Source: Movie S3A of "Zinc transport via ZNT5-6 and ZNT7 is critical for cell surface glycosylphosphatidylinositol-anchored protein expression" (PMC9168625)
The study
The authors ask what two zinc transporter complexes of the early secretory pathway, ZNT5-ZNT6 and ZNT7-ZNT7, do in the making of GPI-anchored proteins. They use knockout human cell lines and medaka fish (Oryzias latipes) in which Znt5 and Znt7 were disrupted by CRISPR/Cas9.

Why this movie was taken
It is one of a set comparing medaka larvae with different combinations of Znt5 and Znt7 mutations. This larva is heterozygous for Znt5 and homozygous mutant for Znt7 (Znt5+/-;Znt7-/-). Each genotype has an A movie, without the touch test, and a B movie, in which the larva is touched with a fine needle; this is the A movie. Single panel, one larva on a dark background. No fluorescent reporter is described for the movie. The matching still pictures are of larvae 7 to 8 days after fertilization; the age in the movie itself is not stated. Frame interval, playback speed and scale are not given, and no clock or scale bar is visible in the supplied frames.

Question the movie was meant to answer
What does a larva of this genotype do when it is not touched, in its posture, its position and any movement?

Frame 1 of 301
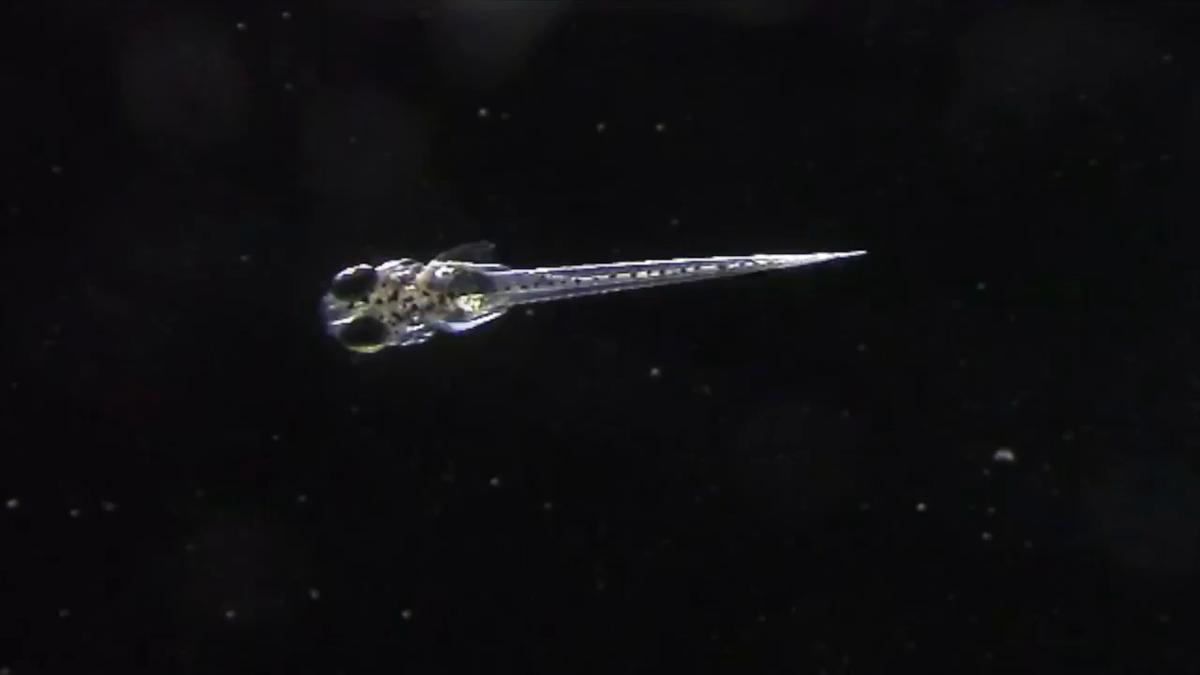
The larva is holding a dorsal-up posture with its trunk and tail straight: both pigmented eyes show symmetrically on either side of the head, and the dorsal melanophores run in a line down the back to the tail tip. Teleost larvae normally keep upright when the inner ear and eyes report tilt to hindbrain and spinal circuits, which adjust axial muscle and pectoral fins, while the swim bladder sets buoyancy. One pectoral fin is spread from the flank and the other appears to lie closer to the body, although one frame cannot say whether they are beating.

The genotype tests how much zinc transport into the early secretory pathway this behaviour needs. ZNT5-ZNT6 and ZNT7-ZNT7 carry zinc into the lumen of early secretory compartments, where it can supply enzymes being made there, including GPI-anchored ectoenzymes such as tissue-nonspecific alkaline phosphatase. This larva lacks functional ZNT7 but keeps one intact Znt5 copy, so it can probably still assemble some ZNT5-ZNT6.

At this moment the body plan looks well formed, with no obvious axial curvature or rolling onto the side. Whether the larva actively holds this posture, swims spontaneously or simply rests must come from later frames, since nothing touches it here.

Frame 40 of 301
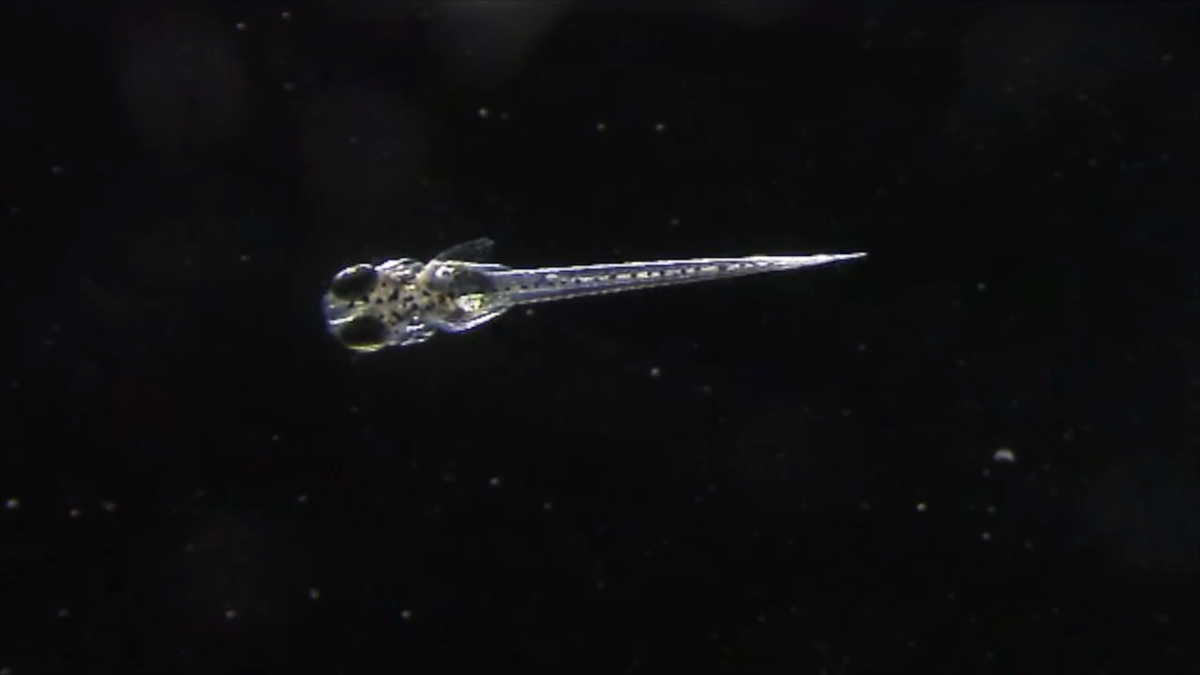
The larva is working its pectoral fins while the rest of its body holds still, so it is awake and motor-active rather than simply resting. Both fins change angle and outline repeatedly, swinging away from the flank and back. Meanwhile the head, trunk and tail tip keep their place against the surrounding specks, and the back stays uppermost. This settles the earlier doubt about whether the fins beat, although these samples are too sparse to give a rate or show whether left and right alternate.

Spinal motor neurons are probably driving the fins' abductor and adductor muscles in turn, while the axial swimming circuit stays quiet, since no bend travels down the trunk. In larval zebrafish, pectoral fin beating also stirs water along the skin, where much gas exchange occurs; here it could do that, help hold position, or both. Loss of ZNT7 with one intact Znt5 copy therefore still permits fin movement and upright posture in this larva.

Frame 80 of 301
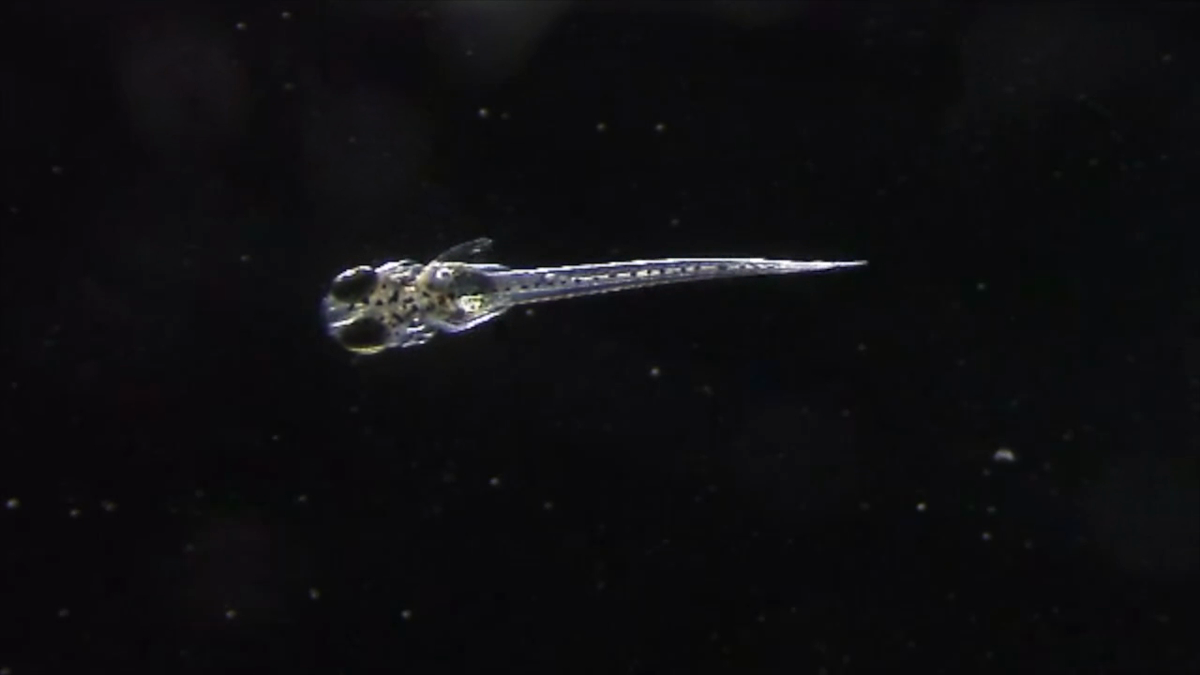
The larva has now recruited its axial muscle: after staying straight for most of the interval, the rear half of the tail begins by frame 76 to curve gently toward the flank whose pectoral fin has mostly lain closer to the body, its left. The tip shifts only about 2% of body length, while the head and front trunk hold still and nearby specks stay put, so a current sweeping the whole fish along is unlikely. Spinal motor neurons on the concave side are probably shortening the caudal myotomes there. This could be a steering correction or the first bend of a swim, but one bend without forward movement cannot tell which.

The fins keep beating, each with a steady rhythm: the pattern recurs every 20 frames, with two apparent beats in that time. Their cycles are roughly opposed, by something between a third and a half of a beat, so one usually stands out as the other folds. That is left-right alternation, as in larval zebrafish, although the true beat rate could be higher because the movie shows a new picture only every fourth frame. Despite lacking ZNT7, this larva therefore makes a tail movement untouched.

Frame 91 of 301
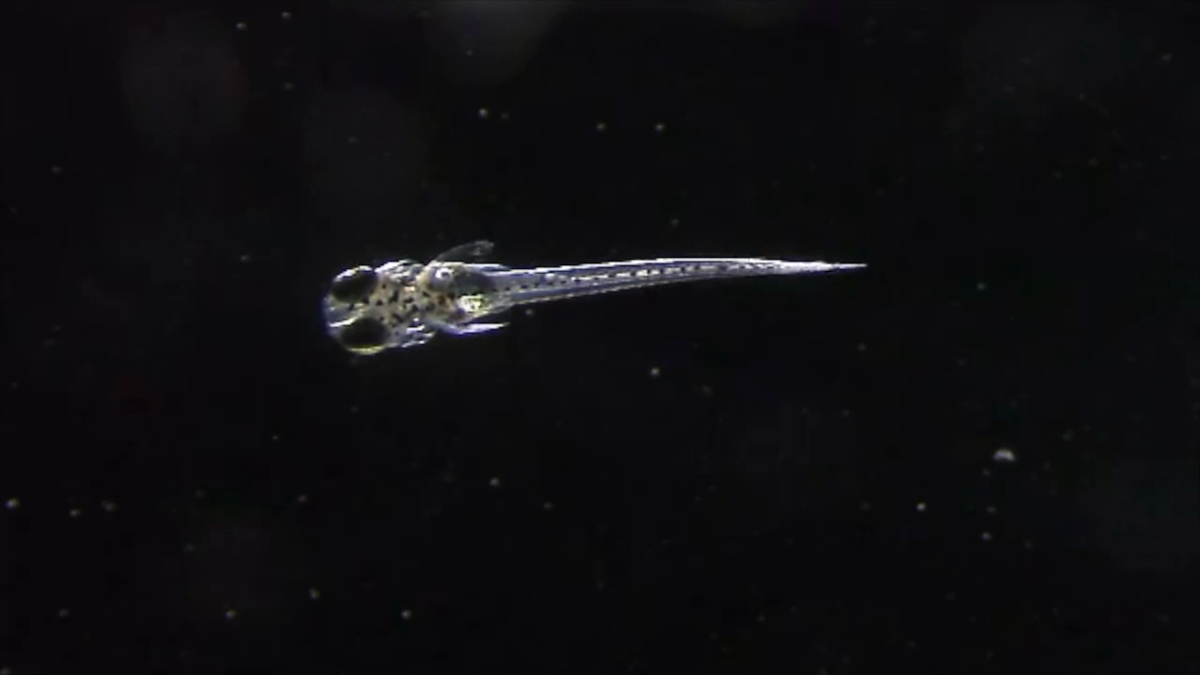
The larva is holding and very slightly deepening its tail bend rather than swimming with it. The rear tail stays curved toward the left flank with no reversal or travelling wave, and the head stays in place. A swim's first bend should quickly give way to one on the other side, yet here the fins change position and return while the curve persists, so the earlier "first bend of a swim" reading is now unlikely. Low, steady activity in slow muscle fibres on the concave side could sustain it, as a postural trim against uneven fin thrust or as early recruitment for a turn; purely passive stiffness is less likely while the curve is still growing.

The pectoral fins remain active: the extended right one folds inward as the left begins to leave the flank, then opens again. At the end both stand away from the body. This still fits the rhythm of the hovering fins, because their beats are offset by less than a strict half-cycle and can overlap. Fin and tail control thus appear separable in this untouched larva.

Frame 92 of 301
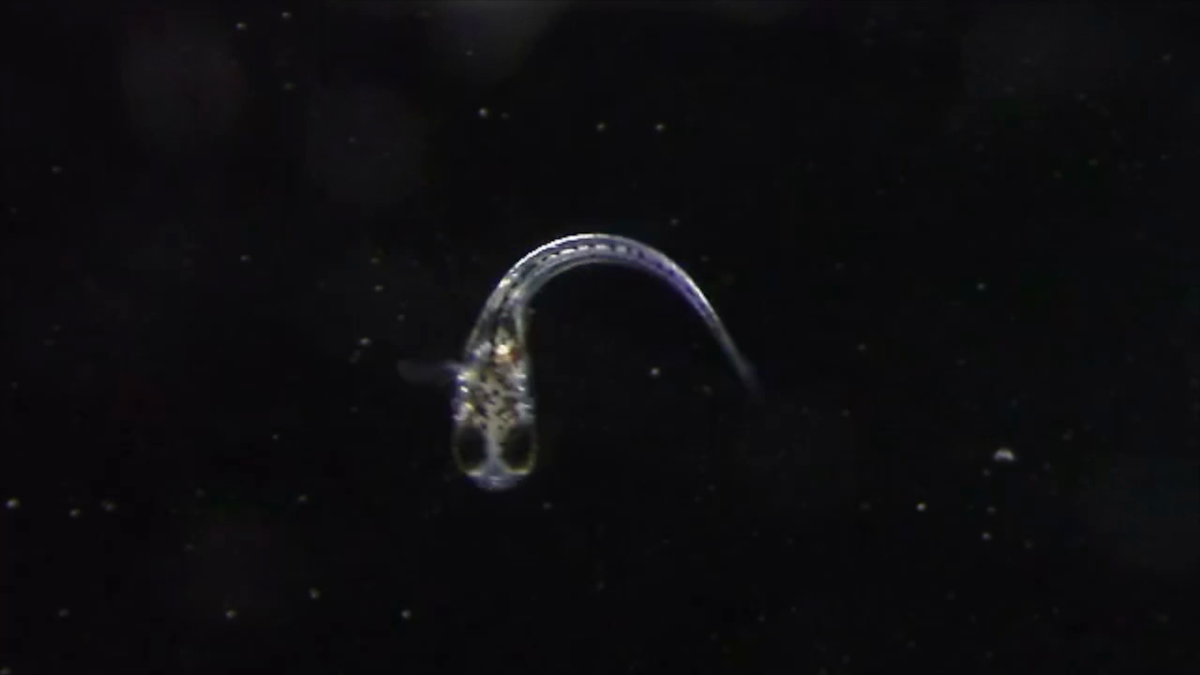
The larva is making a sharp turn, throwing its trunk and tail into a deep C between two successive pictures. Its head swings roughly a quarter turn toward the concave left flank, while the tail curls so far that its tip nearly points the same way as the snout. The specks stay put, so the larva itself is turning. A new picture comes only every fourth frame and the frame interval is unknown, so the speed of the bend cannot be given.

Reticulospinal neurons in the hindbrain probably drove motor neurons down one side almost together, contracting fast myotomal fibres while crossed inhibition quieted the other side. A C-shape fits either a large spontaneous turn or a startle-like C-start; no touch is seen, but vibration cannot be excluded. The outer pectoral fin stands out from the body and the inner one is out of sight, probably folded. In zebrafish larvae the fins stay against the body during the fastest, short-latency C-starts but open in slower ones [PMC3281131], so the open fin argues somewhat against that fastest escape, if medaka behave alike.

The C deepens on the side of the earlier held bend, which may therefore have been preparation rather than trim. Both eyes still face up symmetrically, so balance holds. Without ZNT7, this larva can still produce a strong, coordinated axial contraction.

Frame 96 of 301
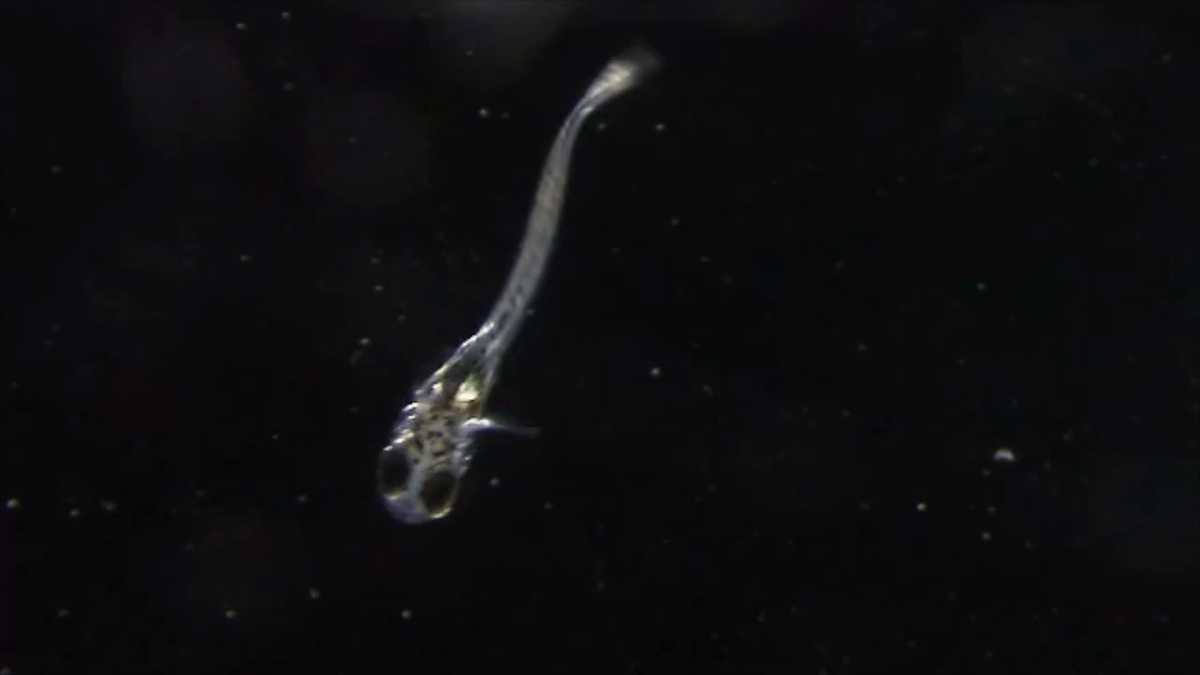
The larva has come out of the C-bend. Its trunk is nearly straight, with only the caudal end still turned toward the formerly concave flank. The head has swung back roughly 25 to 30 degrees the other way, so part of the turn is undone. Motor neurons on the opposite side probably fired next, while elastic recoil of skin and notochord helped; tail beats between the sampled frames could have been missed.

Unfolding the tail pushes water backward, yet the body has advanced less than a head length. So far this looks more like reorientation than the long propulsive stroke that follows a C-start in other teleosts, although the unknown frame interval limits that comparison.

The pectoral fins have swapped roles: the inner one now stands out and its partner is out of sight, perhaps braking or steering. The tail shows oblique stripes, probably myotomes of its flank, instead of the dorsal melanophore line, suggesting a twist along the body. Both eyes remain visible, so the larva has not rolled over.

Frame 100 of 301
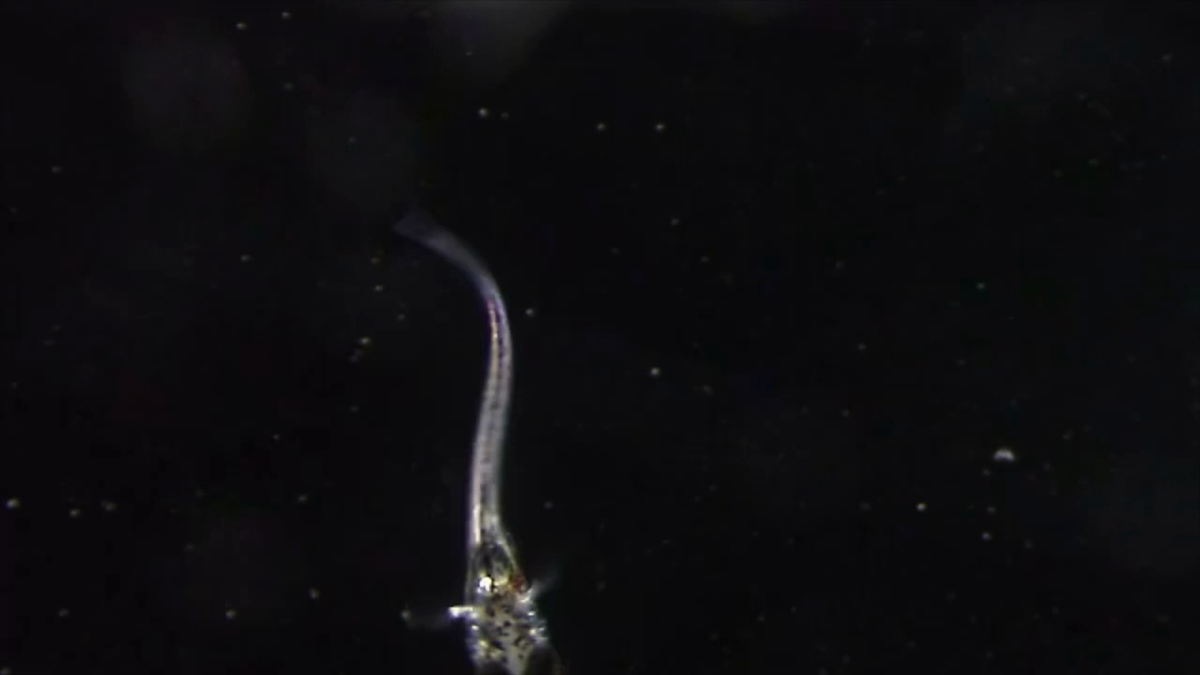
The larva has turned its reorientation into forward swimming: it advances more than a third of a body length while the end of its tail crosses to the opposite flank. Its head is carried partly out of view past stationary specks, so drift is unlikely. The front trunk now curves gently one way and the rear tail the other, an S-shape expected when spinal circuits alternate left and right motor output with a delay toward the tail, pushing water backward. Propulsion therefore follows the turn, and either a spontaneous swim or a startle remains possible.

The heading swings back by roughly 40 degrees toward the side of the original C. Both pectoral fins stand out, perhaps steadying or braking; larval zebrafish usually tuck them during fast swimming [PMC4097112]. The dorsal melanophore line is visible again along the tail, so the earlier twist has eased. Loss of ZNT7 with one Znt5 copy still permits propulsion.

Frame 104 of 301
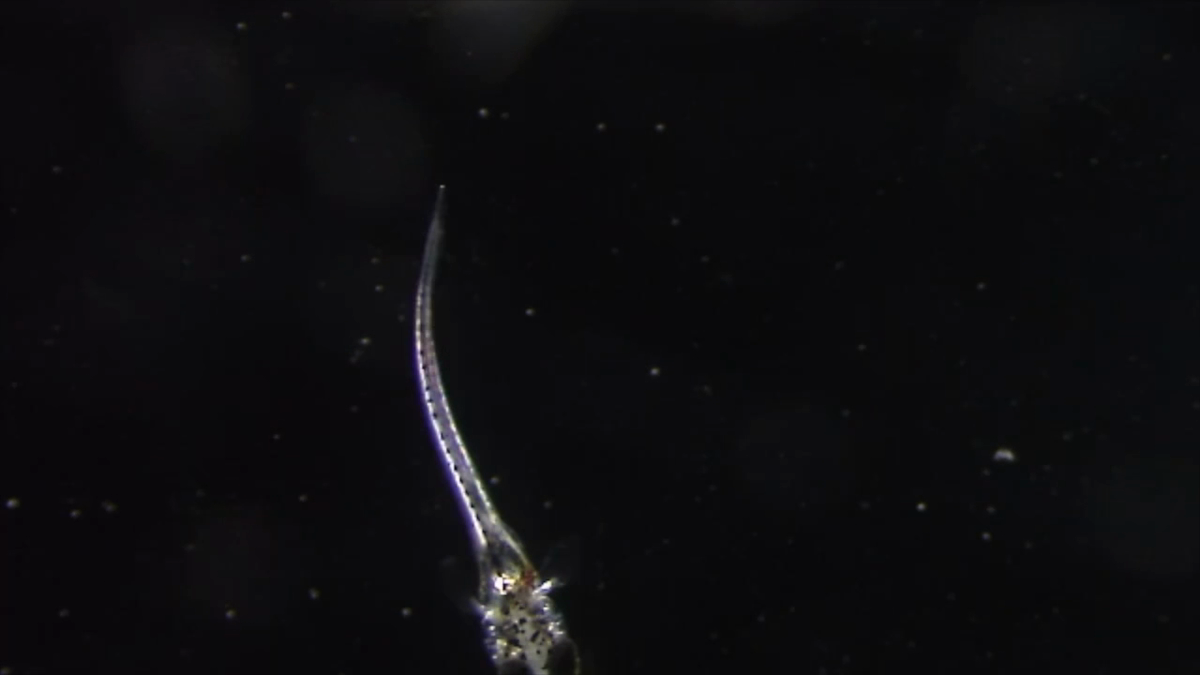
The larva's tail has reversed its bend, a left-right alternation expected of a spinal swimming circuit but now producing almost no forward progress. The rear body was concave toward one flank; it now forms a gentle arc toward the other, the side of the original C, while the visible trunk just behind the head shifts only slightly sideways. Motor neurons on the newly concave side have probably taken over, with crossed inhibition silencing the other side, although elastic recoil could have contributed.

The forward surge therefore seems to have paused, perhaps as a last weak stroke before a glide, since water drag stops a fish this small quickly; missed tail beats remain possible. The pectoral fins lie nearer the body and angle backward, which weakens the braking idea at this moment.

The dorsal melanophores again form a clear row and the tail tip looks narrow, so the larva remains mainly back-up, perhaps slightly tilted or twisted, since the row lies nearer the convex edge.

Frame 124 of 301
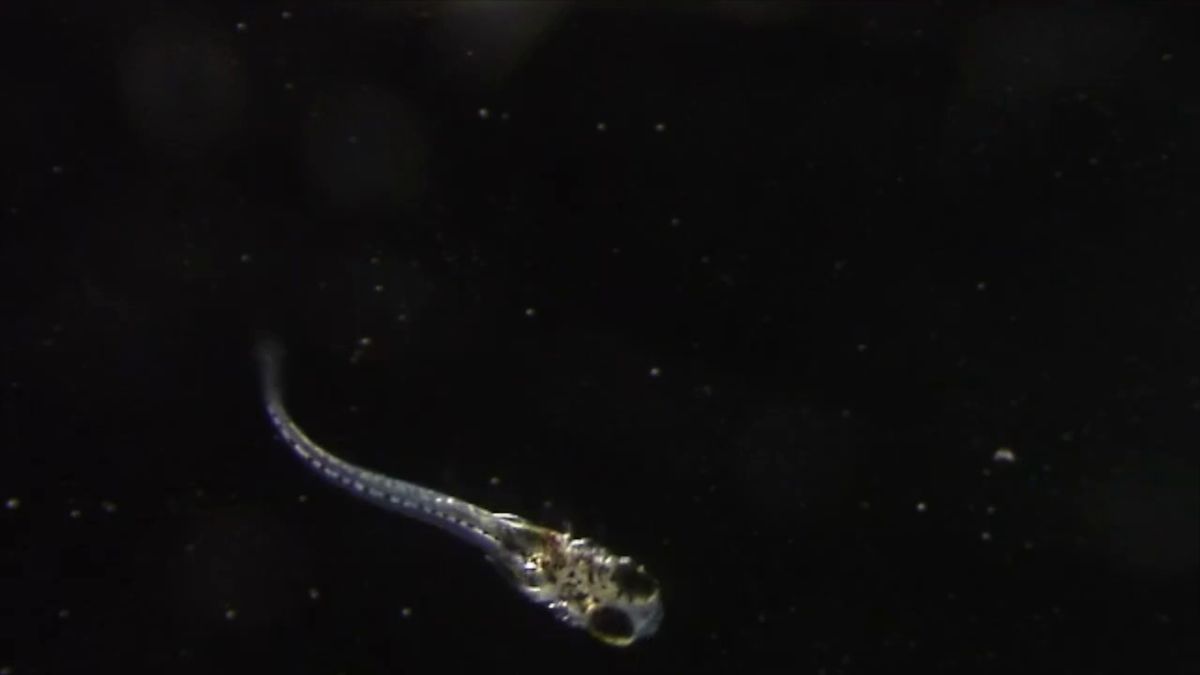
The larva stops swimming, hovers on its pectoral fins, then makes a second abrupt turn, again untouched. Its tail straightens and the body barely advances, so the glide I suggested earlier does not appear. While the head and front trunk hold still, the fins open in turn, first the right and then the left. Meanwhile the tail swings slowly toward the right flank, by about 15 degrees in all, so the axis is not silent: right-side motor neurons are probably shortening the trunk muscle gently, or the last stroke's bend is settling.

The axial muscle then re-engages strongly: from this slight right bend the larva turns by roughly 40 degrees to the left, the side of the original C, between one picture and the next. The head swings back into view and the tail counter-swings, with little forward travel, as expected of a pivot near the trunk. The slow right bend could be a preparatory stroke opposite to the turn. The final S-shape suggests motor output is already alternating along the body. Episodes separated by quiet hovering favour spontaneous bouts over one startle, though unseen vibration remains possible.

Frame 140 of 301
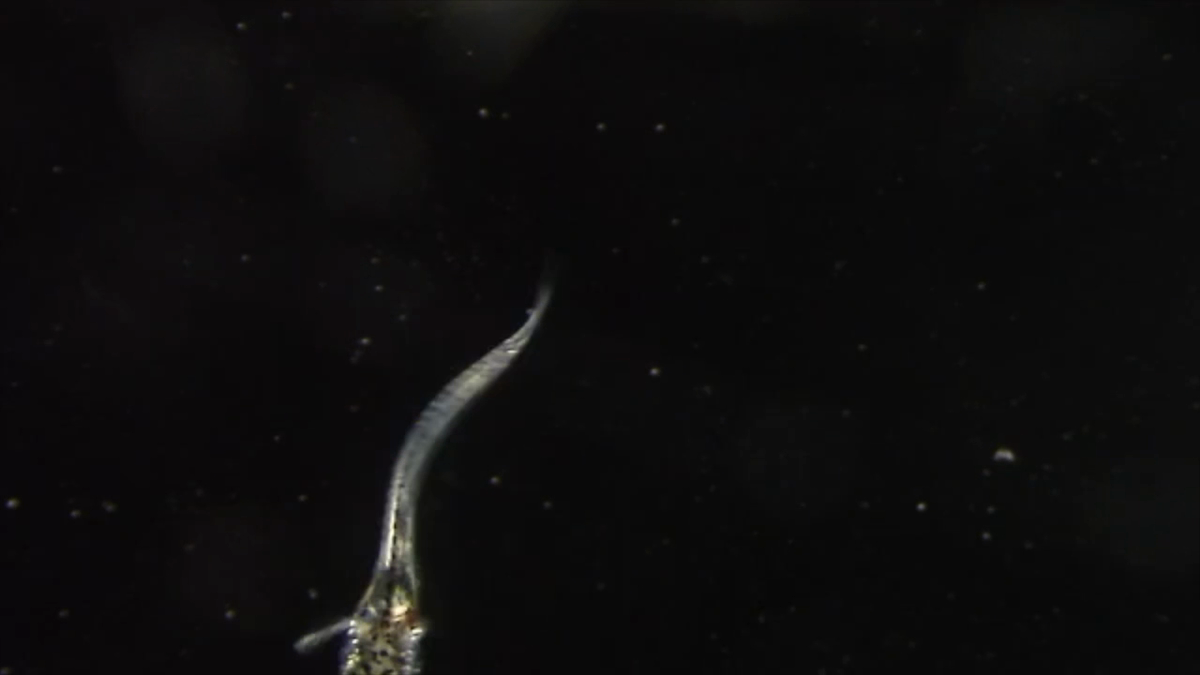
The larva ends its second turn, hovers on its fins, then pivots the other way. The S-shaped tail of the last turn straightens with no advance, the head even easing back slightly, so the alternation I saw there did not lead into sustained swimming. While the trunk stays straight, the right pectoral fin opens first, then the left, again trimming position with little axial activity.

The rear tail then bends slightly toward the right flank, and by the next picture, four frames on, the larva has turned right by about 50 degrees, away from the side of the original C. That bend may be the turn's early recruitment, with right-side motor neurons firing before the left side takes over. By the end the tail has swung to the left in an S, while the mid-body has hardly moved, so this is mainly rotation. The spread right fin, on the inside of the turn, could help by adding drag.

Oblique myotome stripes reappear along the tail, suggesting it twists again. Turns to both sides show that without ZNT7, one intact Znt5 copy is compatible with untouched turning in either direction.

